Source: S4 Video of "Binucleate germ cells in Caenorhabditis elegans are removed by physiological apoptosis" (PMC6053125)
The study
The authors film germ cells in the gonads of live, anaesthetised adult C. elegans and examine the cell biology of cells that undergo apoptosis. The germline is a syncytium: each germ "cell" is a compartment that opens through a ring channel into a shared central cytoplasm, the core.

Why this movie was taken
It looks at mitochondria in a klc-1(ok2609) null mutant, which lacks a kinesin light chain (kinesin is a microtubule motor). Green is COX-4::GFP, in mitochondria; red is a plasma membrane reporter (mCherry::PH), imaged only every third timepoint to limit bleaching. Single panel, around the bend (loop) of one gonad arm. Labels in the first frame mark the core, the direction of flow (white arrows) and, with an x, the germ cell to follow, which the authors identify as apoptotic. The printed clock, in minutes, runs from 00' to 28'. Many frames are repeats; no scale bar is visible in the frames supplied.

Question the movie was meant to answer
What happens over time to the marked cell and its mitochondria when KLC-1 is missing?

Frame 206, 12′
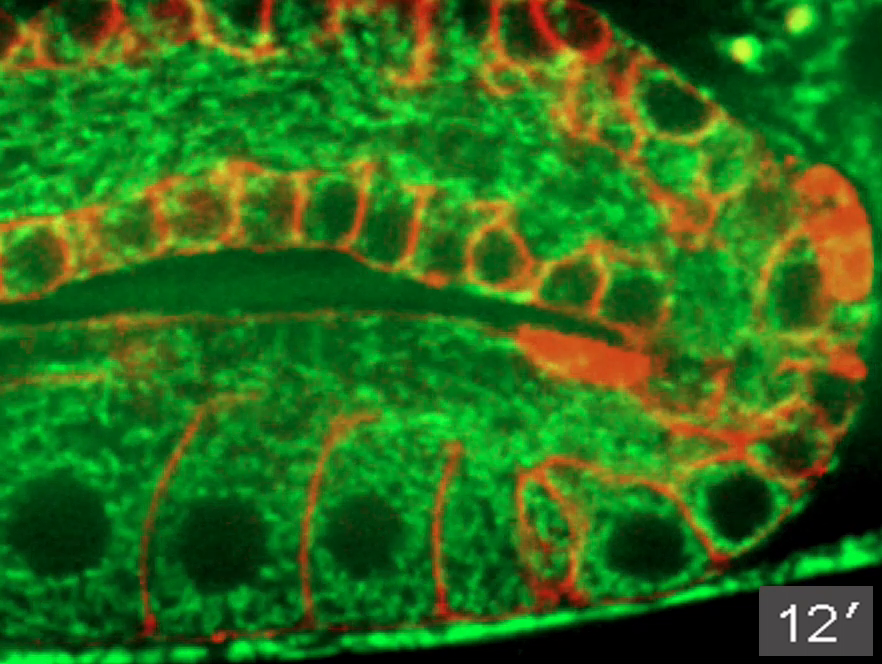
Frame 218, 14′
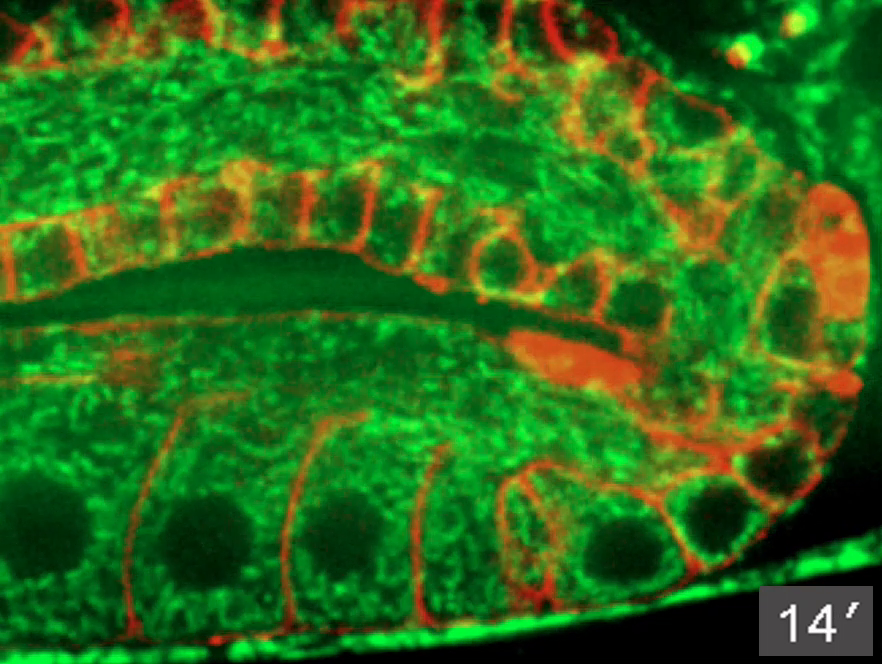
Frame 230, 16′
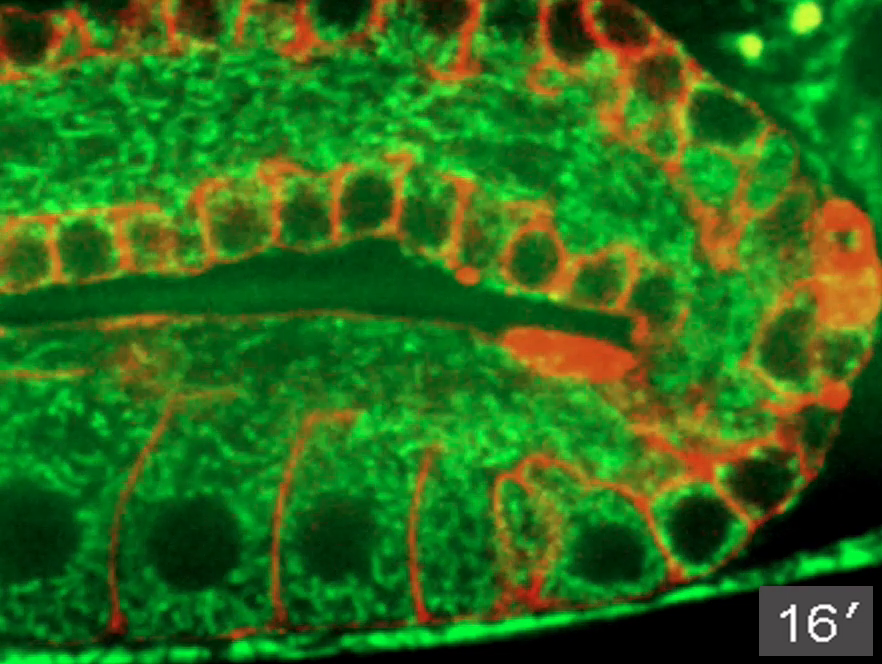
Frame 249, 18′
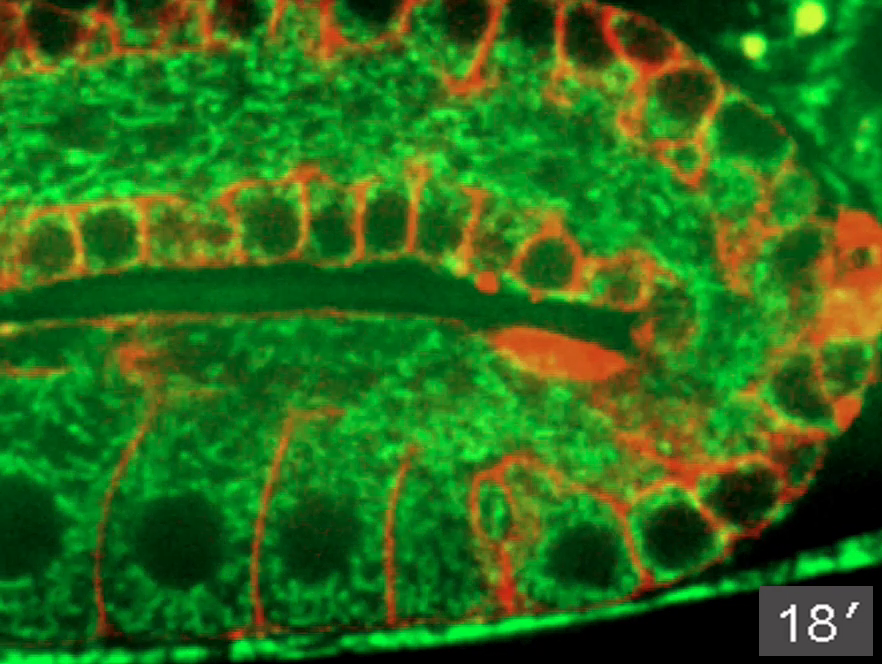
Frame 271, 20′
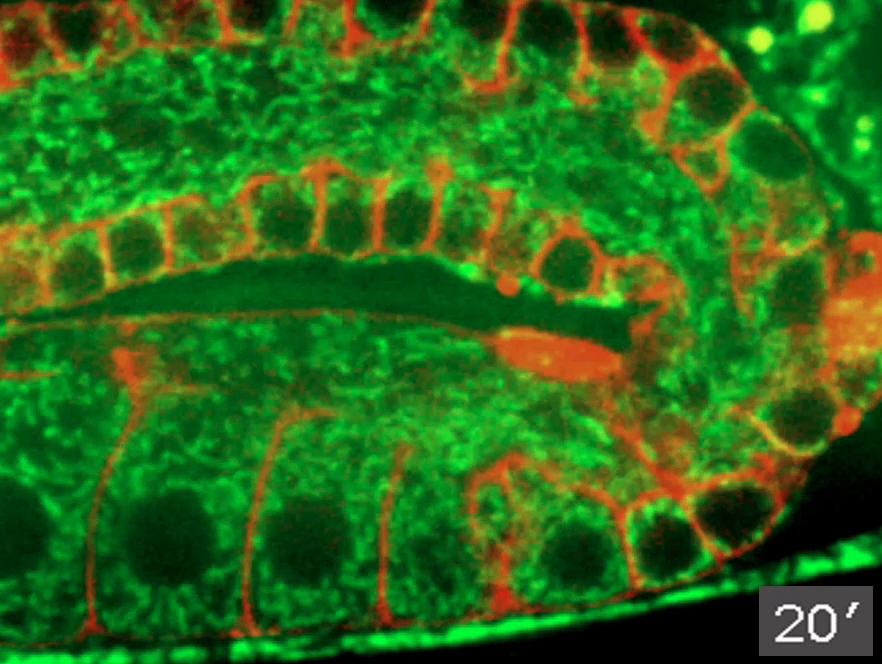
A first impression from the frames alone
The cell keeps losing cytoplasm after its channel looks closed, without concentrating its mitochondria. Seen: from about 12-14' mCherry::PH crosses the core-facing side with no detectable gap. The cell profile still falls until 28', the nucleus shrinks only slightly, and COX-4::GFP density in the remaining rim stays about the same. Inference: these are hard to reconcile if the cell is truly sealed. Water loss from a sealed cell should raise mitochondrial density. Constant density instead suggests that cytoplasm and mitochondria leave together through an unresolved or out-of-plane opening, that membrane and cytoplasm are being bitten off, or that mitochondria are lost or dimmed inside. Without KLC-1, mitochondria may leave only passively, in proportion to cytoplasm, rather than ahead of it. This differs from simple trapping and would separate selective export from bulk drainage.

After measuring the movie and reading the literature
Small late shrinkage after apparent channel closure
One dying worm germ cell lacking a motor part shrinks a little more after its opening looks shut while its mitochondria barely look more crowded, but one optical slice cannot tell a leak from late closure, clumping of mitochondria or loss of focus.

The tests that would decide this (cell volume, a cytosolic leak marker, the channel out of plane, total mitochondria) cannot be run on this movie. What follows is one klc-1 cell in one optical plane.

In the worm gonad a dying germ cell empties into the shared core through its ring channel, then closes off. Without kinesin light chain KLC-1 it keeps most of its mitochondria. The reader saw the cell go on shrinking after its channel looked shut, without its mitochondria concentrating, and proposed continued drainage.

The pixels partly agree. The in-plane gap is gone by 12-14'. The profile falls about 12% from 14' to 24', small beside the earlier fall from 10,880 to 7,420 px, and is flat from 20' to 26'. The drop at 28' is in blurred frames. Mitochondrial density is not strictly constant: relative to core signal it rises 5-8% at 20-22', then returns to its 14' level by 24'. A sealed sphere conserving its mitochondria should show x1.18-1.27 after blur, so the rise falls short, although display scaling is unknown.

That shortfall does not identify a leak. From 18' the marked nucleus's edge loses sharpness and its rim becomes patchier, so one slice may under-read clumped mitochondria; fixed klc-1(RNAi) corpses do hold clusters. Drift is not the whole story. The marked nucleus is nearly constant to 22', and only 1 of 2 neighbours shows a drift signature. Some real shrinkage between 14' and 22' is likely.

The paper supplies most of the context. It places this cell's closure 'by 18 mins', and 33-43% of the 14-24' loss precedes 18'. It shows channels open after shrinkage in orthogonal views, describes slow shrinkage after closure and suggests that mitochondria lost in klc-1 leave with bulk cytoplasm. Shrinkage over tens of minutes appears in both other cells I measured, one in S1 and one in S2. The nearest other paper finds shrinkage and mitochondrial loss simultaneous in wild type.

Left as new is only mitochondrial density after apparent closure in klc-1, which I did not find in print and which this cell cannot settle. Late closure with slow shrinkage is the best-supported reading. A sealed cell with clumped mitochondria is next, and a leak after true closure is possible but untested.

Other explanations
1. Sealed cell, mitochondria conserved but clumped or moved out of plane (about 20%). For: rim patchiness CV 0.22 to 0.35 and a 5-8% core-corrected rise at 20-22'; fixed klc-1(RNAi) corpses hold clusters (26 of 26 with mitochondria). Against: the rise is well short of x1.18-1.27 and is lost by 24'; no z-data.
2. Leak or export in proportion to cytoplasm after true closure (about 10%). For: near-constant density through a modelled volume loss of about 22-25% by 22-24'. Against: one plane, no cytosolic marker, small transient density rise.
3. Mostly section or focus drift, little real shrinkage (about 8%). For: a check sharpness, 1 of 2 neighbours, strong at 26-28'. Against: steady marked nucleus to 22'; other neighbour opposite until 22'.
4. Mitochondria or COX-4::GFP degraded or dimmed (about 5%). For: fall after 22'. Against: coincides with defocus.
5. Sheath cell biting off cytoplasm (about 2%). For: engulfment is reported to speed the second phase. Against: no sheath marker, no fragment seen.
Bleaching or saturation alone: rejected (core about -7%, almost no clipping).

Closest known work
PMC6053125 (source; passages and figures read): same cell and movie; slow post-closure shrinkage, closure by 18', passive bulk loss suggested in klc-1. Left over: density after apparent closure.
PMC11376560 (passages read): nearest other paper. Wild-type tracking; rings fully constrict 30-45 min before corpse formation; shrinkage and mitochondrial loss simultaneous (Fig 1O, from text). Differs: wild type, no klc-1, no test after closure.
PMC6053124 (passages read): commentary on the source; no new data.
PMC8548275 (passages read): hydraulic flow through rachis bridges; no mitochondria found in the passages.
PMC7782850 and PMC9536838 (search abstracts only): KLC-1 in neuronal mitochondrial transport; primordial germ cells shedding mitochondria in lobes.

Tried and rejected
First nucleus segmentation failed at frames 340 and 351; replaced by a gradient path. Threshold masks for oocyte nuclei failed or were unreliable; redone for the adjacent oocyte only. Blur dilution alone as the reason for no rise: rejected, x1.18-1.27 should remain. My first reading that focus drift covers the whole post-14' window was narrowed: sharpness is steady to 16' and the marked nucleus to 22'. Early S2 frames and the last S1 frame failed to segment and were ignored.

